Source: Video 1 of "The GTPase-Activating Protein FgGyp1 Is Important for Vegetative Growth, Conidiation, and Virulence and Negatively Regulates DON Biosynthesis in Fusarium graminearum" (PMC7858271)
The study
The authors delete the gene FgGYP1, which encodes a TBC-domain protein related to yeast Gyp1 (a GTPase-activating protein for a Rab GTPase), in this wheat pathogen. They compare the mutant with the wild-type strain PH-1, including by live-cell imaging of fluorescent proteins.

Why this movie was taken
It is the wild-type (PH-1) reference for a comparison with the deletion mutant, which is filmed separately. The strain expresses GFP-FgSnc1 (green), a tagged v-SNARE; its yeast relative takes part in the fusion of Golgi-derived vesicles with the plasma membrane. One hypha is shown in three stacked panels of the same field: top, overlay of green and transmitted light; middle (labelled FITC), GFP alone; bottom (labelled TD), transmitted light alone. The printed clock runs from 0:00:00.000 to 0:01:55.998 (about 116 s); the frame interval is not stated. Scale bar 10 µm.

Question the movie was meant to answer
Where is GFP-FgSnc1 found in a wild-type hypha, and does its distribution change over the time filmed?

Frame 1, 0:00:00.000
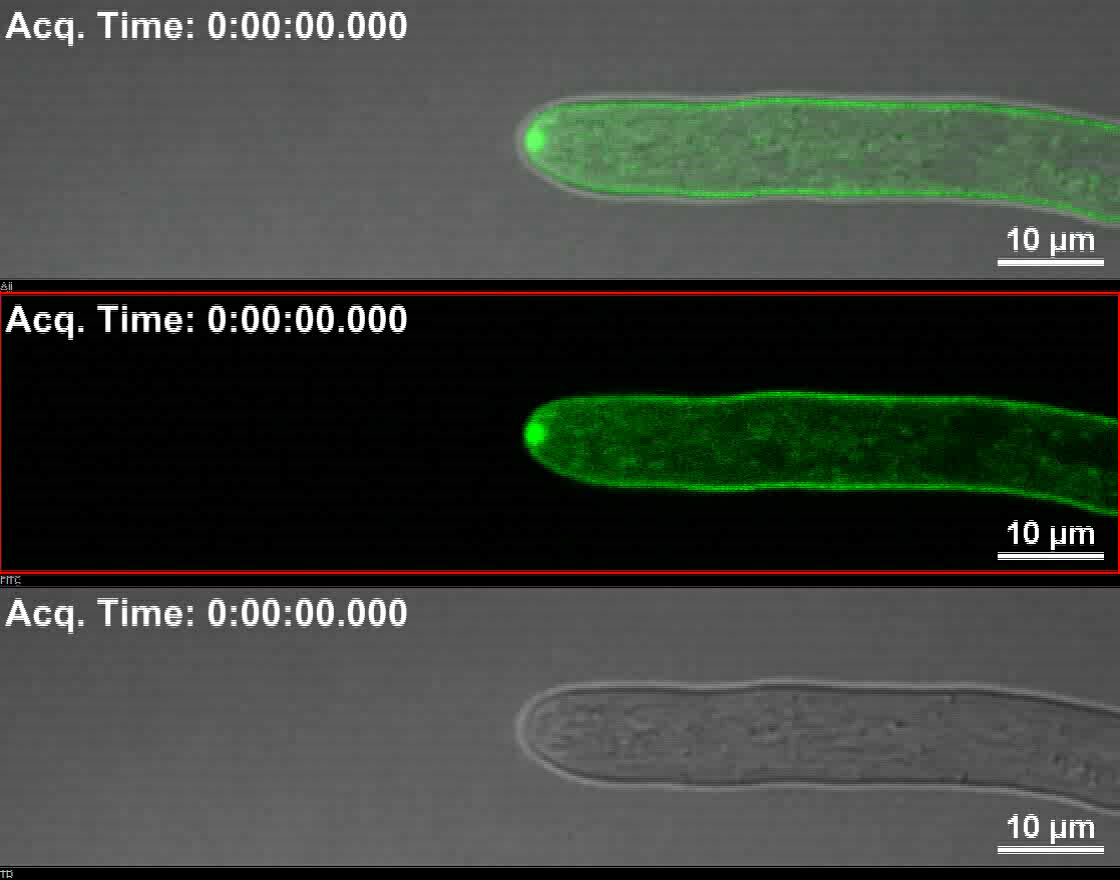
This hyphal tip cell of wild-type F. graminearum is polarised for secretion. In filamentous fungi generally, Golgi-derived vesicles carrying membrane and wall-building enzymes travel along the cytoskeleton to the apex, gather in a vesicle cluster called the Spitzenkörper, and fuse with the plasma membrane there, while turgor expands the soft new wall. Snc1-type v-SNAREs ride on these vesicles, pair with plasma-membrane SNAREs to drive fusion, and are then retrieved by endocytosis, typically just behind the tip, and returned through endosomes and the Golgi. GFP-FgSnc1 therefore reports both the vesicles and the membrane that receives them. Yeast Gyp1 inactivates a Rab of this trafficking route, so this wild-type hypha sets the standard for judging the mutant.

At time zero FgSnc1 is strongly concentrated in one compact spot, about 2 µm across, against the apical membrane of a hypha roughly 9 µm wide. Its position and size suit a Spitzenkörper, though no second marker confirms this. FgSnc1 also lines the lateral plasma membrane, and the cytoplasm holds a weak, mottled signal, probably vesicles, endosomes and Golgi elements that are poorly resolved here. The smooth, tapered dome suggests an active tip, but one frame cannot show growth; later frames must test whether the tip advances and the spot keeps its place.

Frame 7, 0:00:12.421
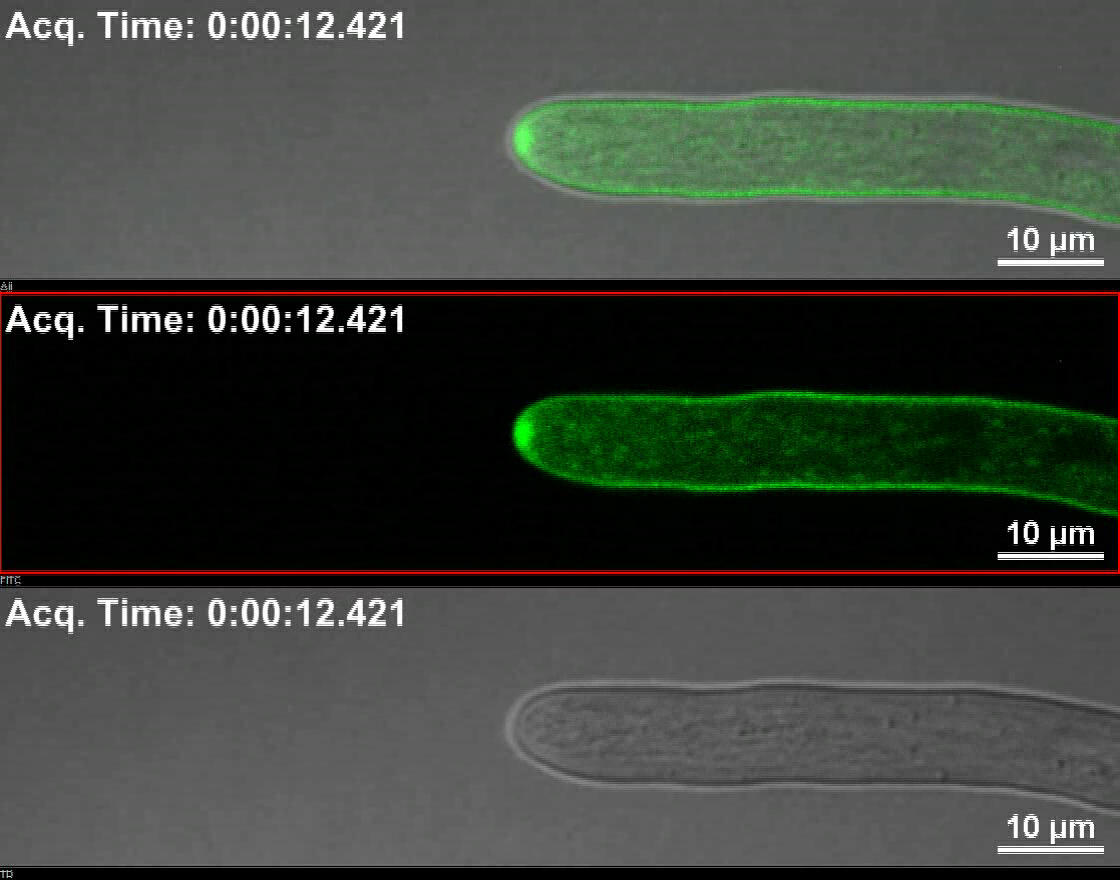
The tip is growing, which answers the question left open at time zero: the apex advances about 1 µm in 12.4 s, roughly 5 µm/min, while the contours of the side walls behind it stay in place, so this is apical extension and not drift of the whole hypha. The FgSnc1 concentration moves forward with the apex, as expected if vesicle supply keeps pace with the expanding surface, and this strengthens the Spitzenkörper reading. It also changes from a rounded spot to a flatter cap spread along the apical membrane. The vesicle cluster may be pressing closer to the membrane, or more FgSnc1 may have been delivered into the membrane by fusion; a slight focus change could contribute, and single fusion events are not resolved.

FgSnc1 still lines the lateral membrane. The cytoplasmic puncta rearrange between exposures about 4 s apart, consistent with mobile trafficking compartments, but too sparsely sampled to tell delivery from recycling.

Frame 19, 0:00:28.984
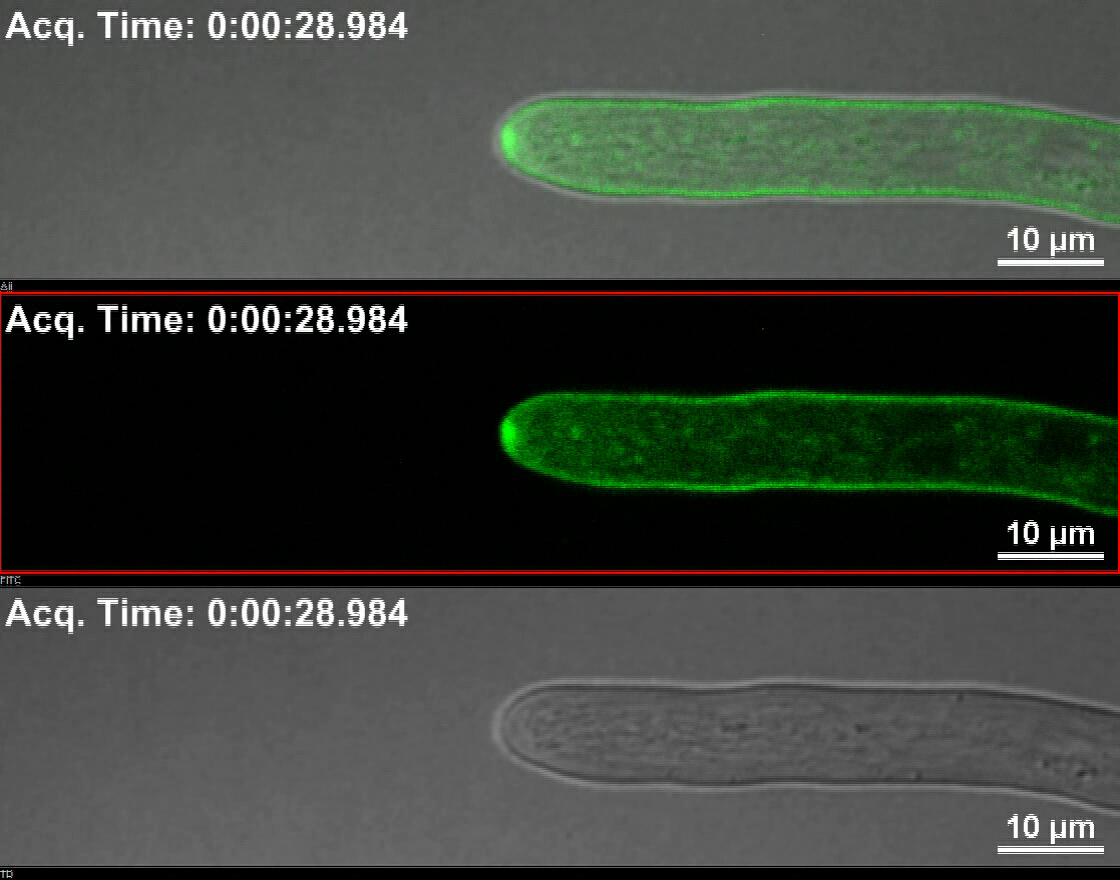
The tip keeps extending at a nearly constant rate, so secretion and wall expansion appear to stay balanced. The apex gains another 1.2 µm in 16.6 s, about 4.5 µm/min, while the side-wall contours farther back stay fixed. The FgSnc1 concentration remains centred on the apex throughout. Because the apical surface is continually renewed, holding this position requires ongoing vesicle supply, probably helped by recycling of the SNARE from the membrane.

The cap described earlier was not a lasting reorganisation: the apical signal becomes more compact again and varies modestly between exposures, which could reflect vesicle turnover or small focus shifts.

Behind the apex, FgSnc1 puncta are now more distinct, some 0.5–1 µm across. They are too large to be single secretory vesicles, allowing for optical blur, and are more likely endosomes, Golgi elements or vesicle clusters. Their pattern changes with each exposure, so individual paths cannot be followed. Darker areas about 40 and 53 µm behind the apex, faintly present since time zero, probably mark organelles that exclude FgSnc1, such as nuclei or vacuoles. They shift tipward by roughly 1–3 µm here, so the hypha is moving its organelles forward along with its tip.

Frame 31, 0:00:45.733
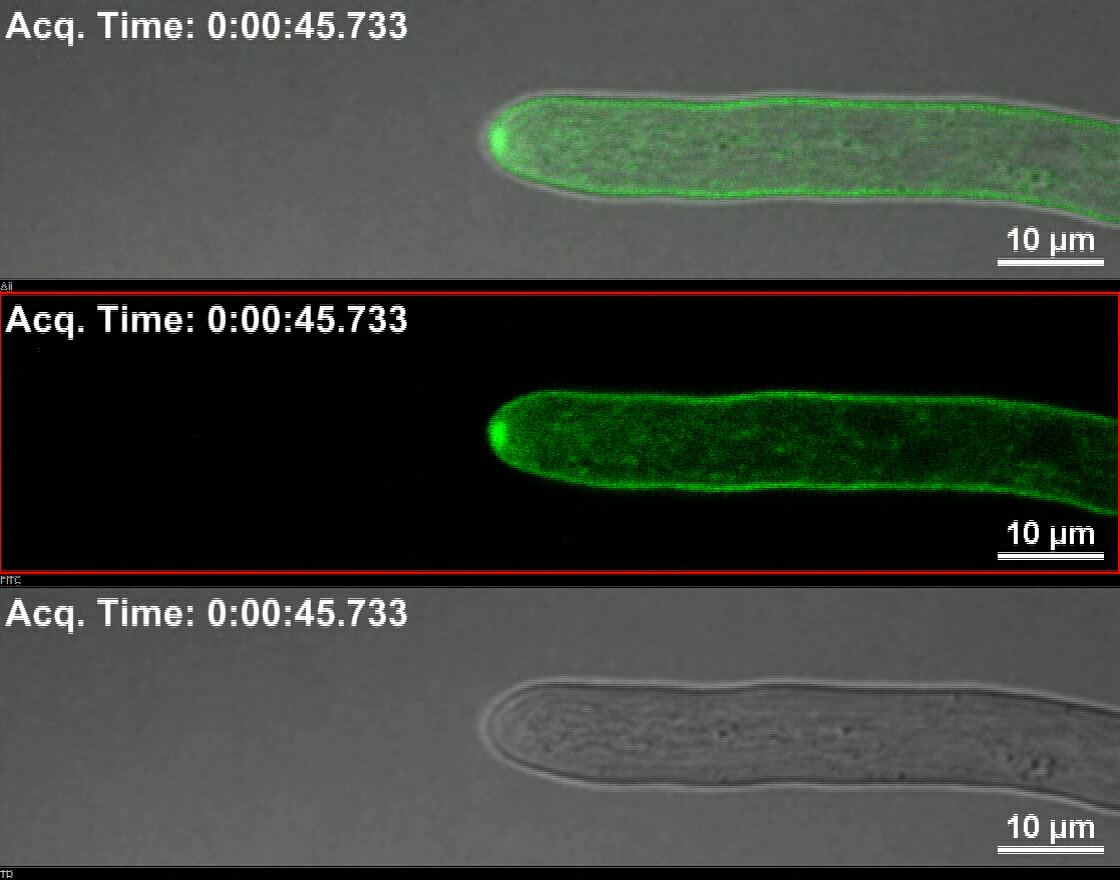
The hypha is still in steady polarised growth: the apex gains about 1.1–1.3 µm in 16.7 s, roughly 4–5 µm/min, too close to the earlier rate to call a change. The dome keeps its taper as it advances, so wall expansion remains focused at the tip while older apical wall becomes side wall.

FgSnc1 stays on the growth axis, but its apical signal now looks rounder and extends slightly inward from the membrane. That fits a three-dimensional vesicle cluster behind the apex better than a purely membrane-bound cap, although blur prevents separating the two pools.

FgSnc1 also persists along the side membrane tens of micrometres back, where the wall is not visibly expanding. Retrieval near the tip is therefore probably incomplete, or some FgSnc1 is delivered along the flanks; this movie cannot distinguish these. The internal puncta continue to rearrange, and the prominent one behind the apex is no longer identifiable. Deeper in the cell, the FgSnc1-excluding region lying against one side membrane begins to pull ahead of its neighbour. It ends 36–37 µm behind the apex after moving about 4–5 µm tipward, most of it in the last 8 s, while the neighbour moves by about 1 µm, so this is probably active transport of a single organelle.

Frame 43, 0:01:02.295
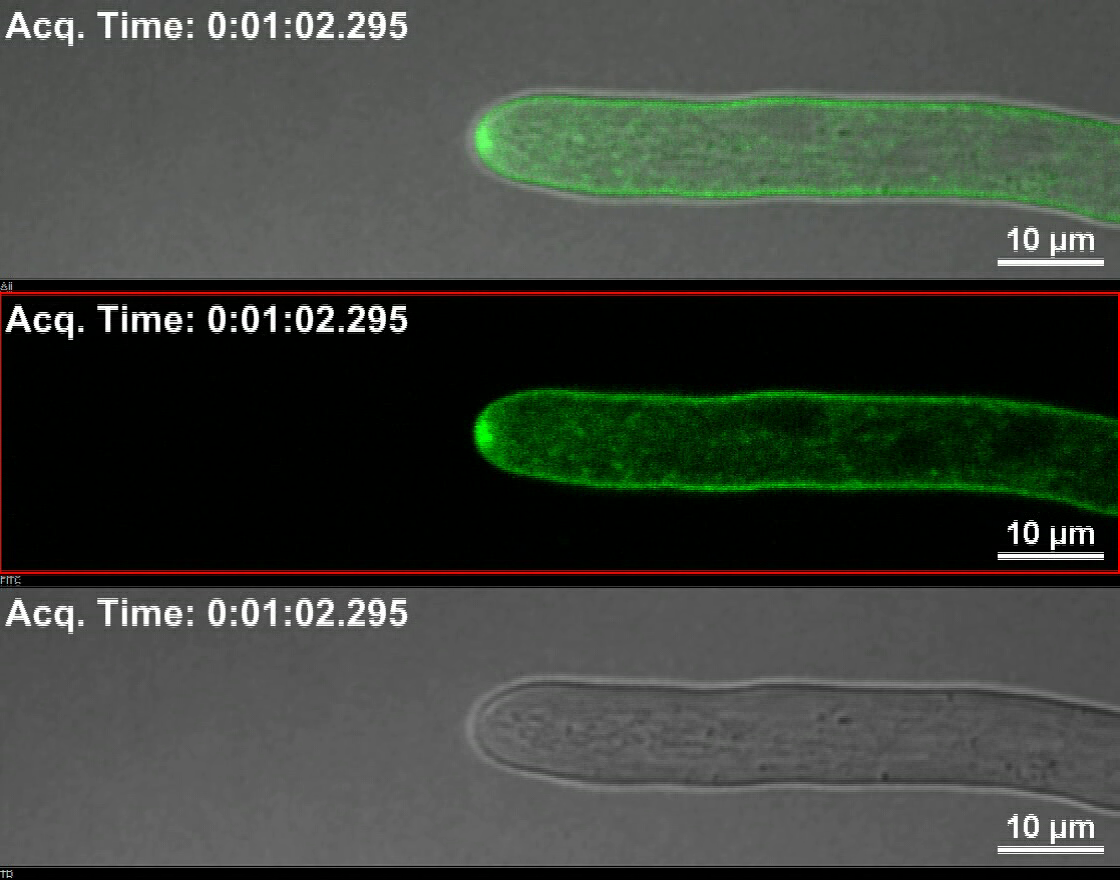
The hypha keeps extending: the apex gains about 1.1–1.3 µm in 16.6 s, near 4.3 µm/min, within the range seen so far. FgSnc1 stays concentrated at the growing pole and only shifts between a compact, dimmer spot and a broader crescent along the apical membrane. The pool therefore looks stable in position though probably dynamic in content, with vesicle arrival balanced by fusion and retrieval.

One organelle now moves much faster than the tip. The FgSnc1-excluding region lying against the side membrane travels about 7–8 µm tipward, from roughly 37 to 30 µm behind the apex, at about 27 µm/min, six times the rate of extension. It appears farther forward in every exposure and keeps its elongated shape, 5–6 µm long and about 2.5 µm wide, so this is real transport and not a change of focus. Two similar regions farther back advance by only 1–3 µm, which argues against bulk flow of the cytoplasm and for motors pulling this one organelle along microtubules. Its size suits a stretched nucleus or a small vacuole. No organelle marker settles its identity.

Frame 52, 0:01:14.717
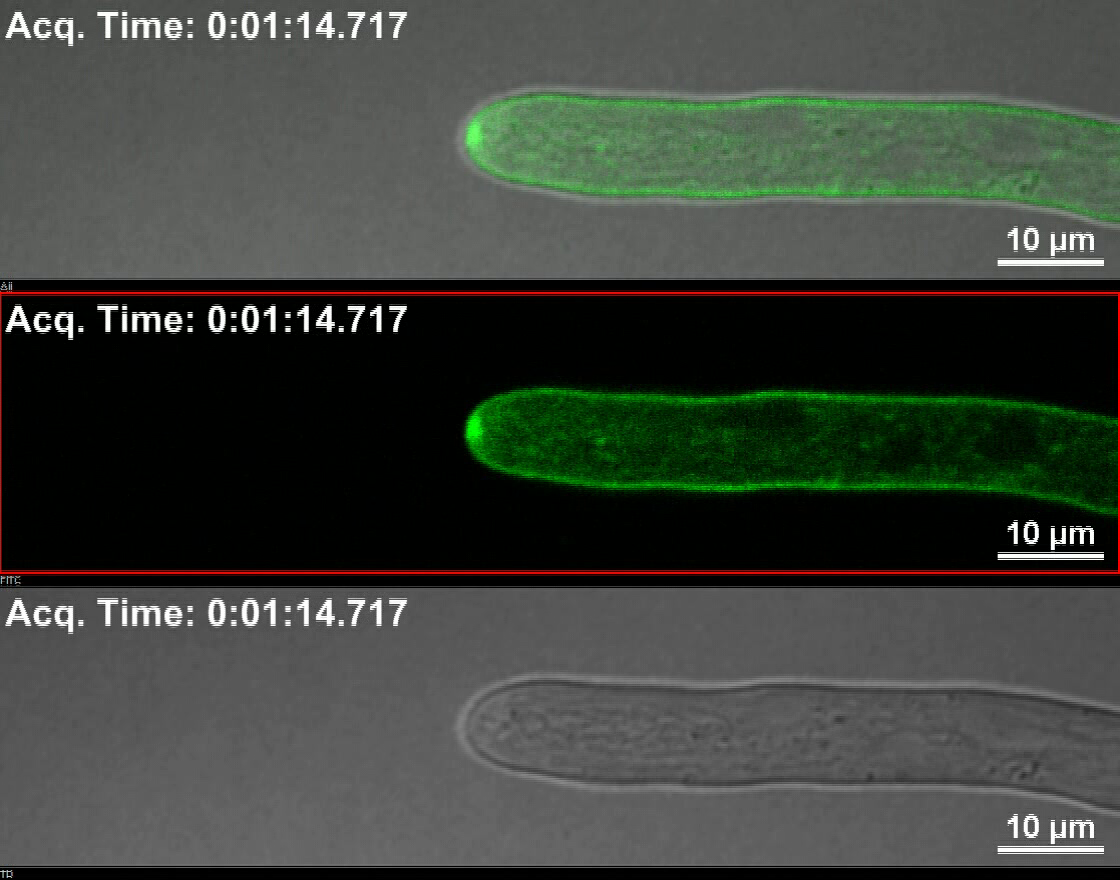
The hypha keeps building wall at its pole. The apex gains about 0.9–1.0 µm in 12.4 s, roughly 4.5 µm/min, within the range seen so far, and the side walls behind it again stay in place. FgSnc1 at first stays in a broad crescent, then draws together by 1:11 into a tighter, more intense focus. Vesicles probably gather more closely at the Spitzenkörper, or arrive slightly faster than fusion and retrieval disperse them. Growth does not visibly speed up, so this looks like fluctuation around a steady balance, and a small focus change could add to it. By the end the pool's centre has also slipped about 0.3–0.4 µm off the growth axis, toward one flank; whether the tip will follow cannot yet be told.

The FgSnc1-excluding organelle that ran forward earlier now slows to about the pace of the tip, so its run was a brief transport episode. It stays elongated beside the side membrane, about 30 µm behind the apex. The two regions behind it also advance by about 1–2 µm, so organelles keep pace with the extending tip while the puncta rearrange among them.

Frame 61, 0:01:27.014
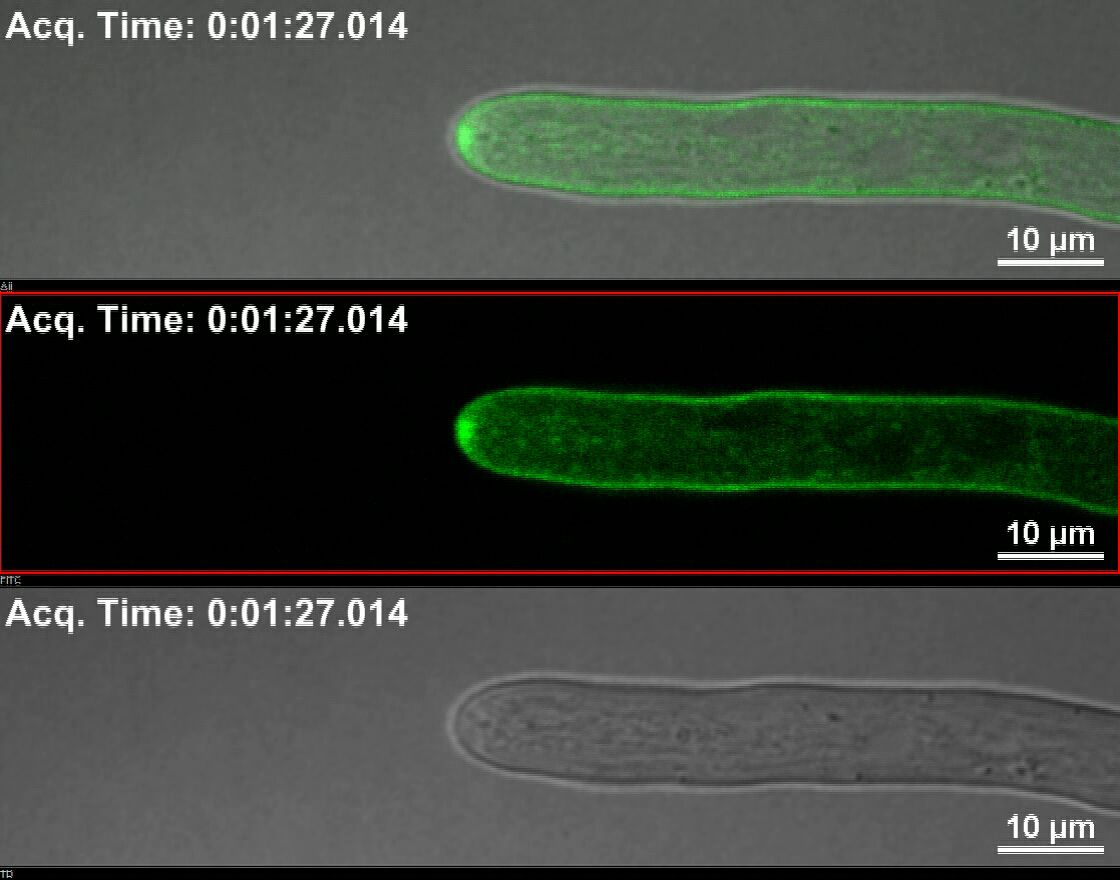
The hypha maintains tip growth while its vesicle pool shifts behind the membrane: the apex gains about 0.9–1.0 µm in 12.3 s, roughly 4.6 µm/min. FgSnc1 first sits about 0.4 µm to one side of the apex, at 1:19, then widens across the apical membrane with a diffuse inward edge and is centred again by 1:27. Meanwhile the apex itself starts to lean toward the same flank, by about 0.2 µm, so the pool may have re-centred partly because the growing dome followed it. In other fungi, growth tends to follow the position of the Spitzenkörper. The lean is still small. The pool's changing shape with no matching change in growth rate again suggests that small fluctuations are buffered, although focus could contribute.

The FgSnc1-excluding regions keep moving tipward, the leading one by about 3 µm and those behind by 1–2 µm, so organelles advance at least as fast as the apex. The leading one stays stretched along the side membrane; their identity as nuclei or vacuoles remains open. Fine longitudinal streaks in transmitted light suggest elongated organelles, perhaps mitochondria, aligned with cytoskeletal tracks. The lateral membrane signal persists.

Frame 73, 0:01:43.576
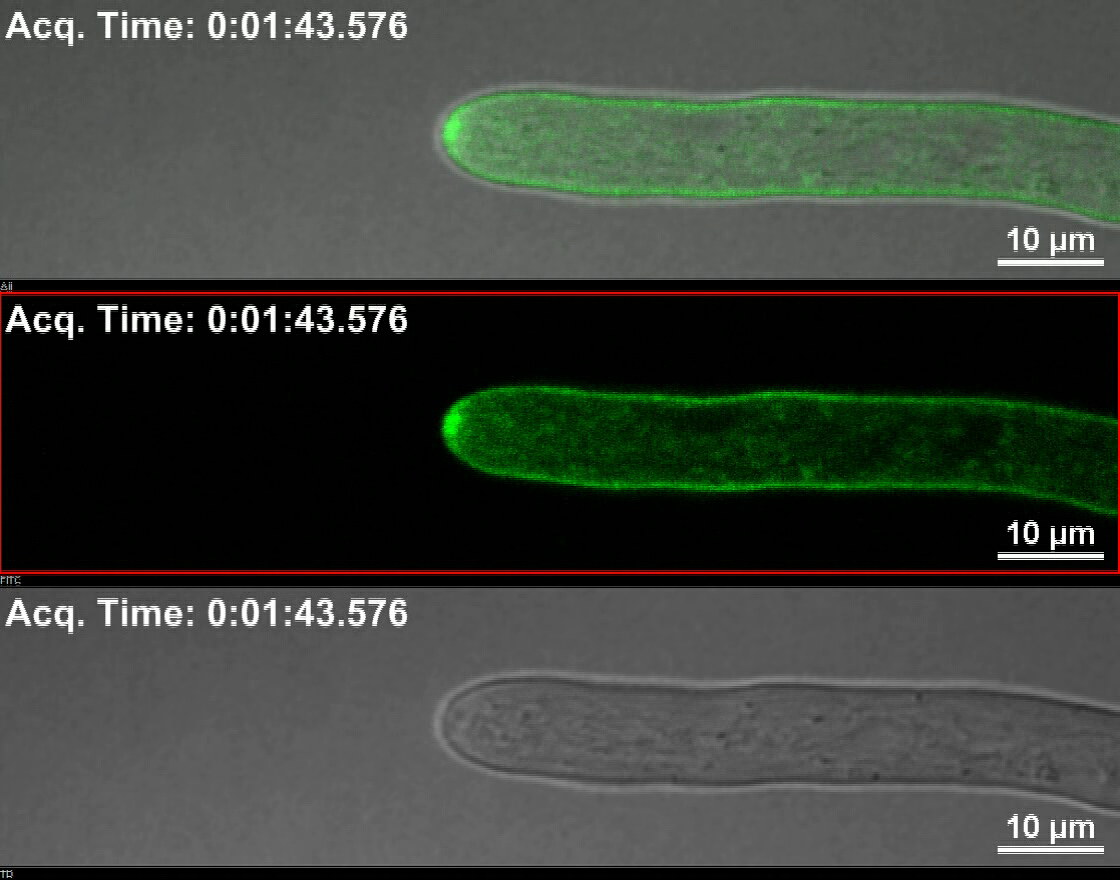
The hypha keeps extending steadily: its apex gains about 1.2 µm in 16.6 s, again close to 4.5 µm/min, so secretion still supplies enough membrane and wall material. The apical FgSnc1 pool first tightens into a bright focus, then spreads into a slightly oblique cap. This repeats the earlier fluctuation, with vesicle arrival, fusion and retrieval probably varying around a balance, though focus may contribute.

The pool also moves off-centre again, to about 0.5 µm from the dome's midline, on the same flank as before. The apex drifts that way by another 0.1–0.2 µm, seen in transmitted light as well as in the FgSnc1 outline, so the growth axis is turning gently. In Neurospora, hyphal growth generally follows the Spitzenkörper, except where an obstacle deflects the tip (PMC6613077). Vesicle delivery biased to one flank is therefore a plausible cause here, but this movie shows only that the two shifts go together.

Farther back, puncta reappear among the FgSnc1-excluding regions and soften their outlines, but the regions stay traceable and keep moving tipward, the leading one by about 3 µm and the others by about 1.5 µm. Organelles thus continue to travel forward with the tip. FgSnc1 remains along the lateral membrane.

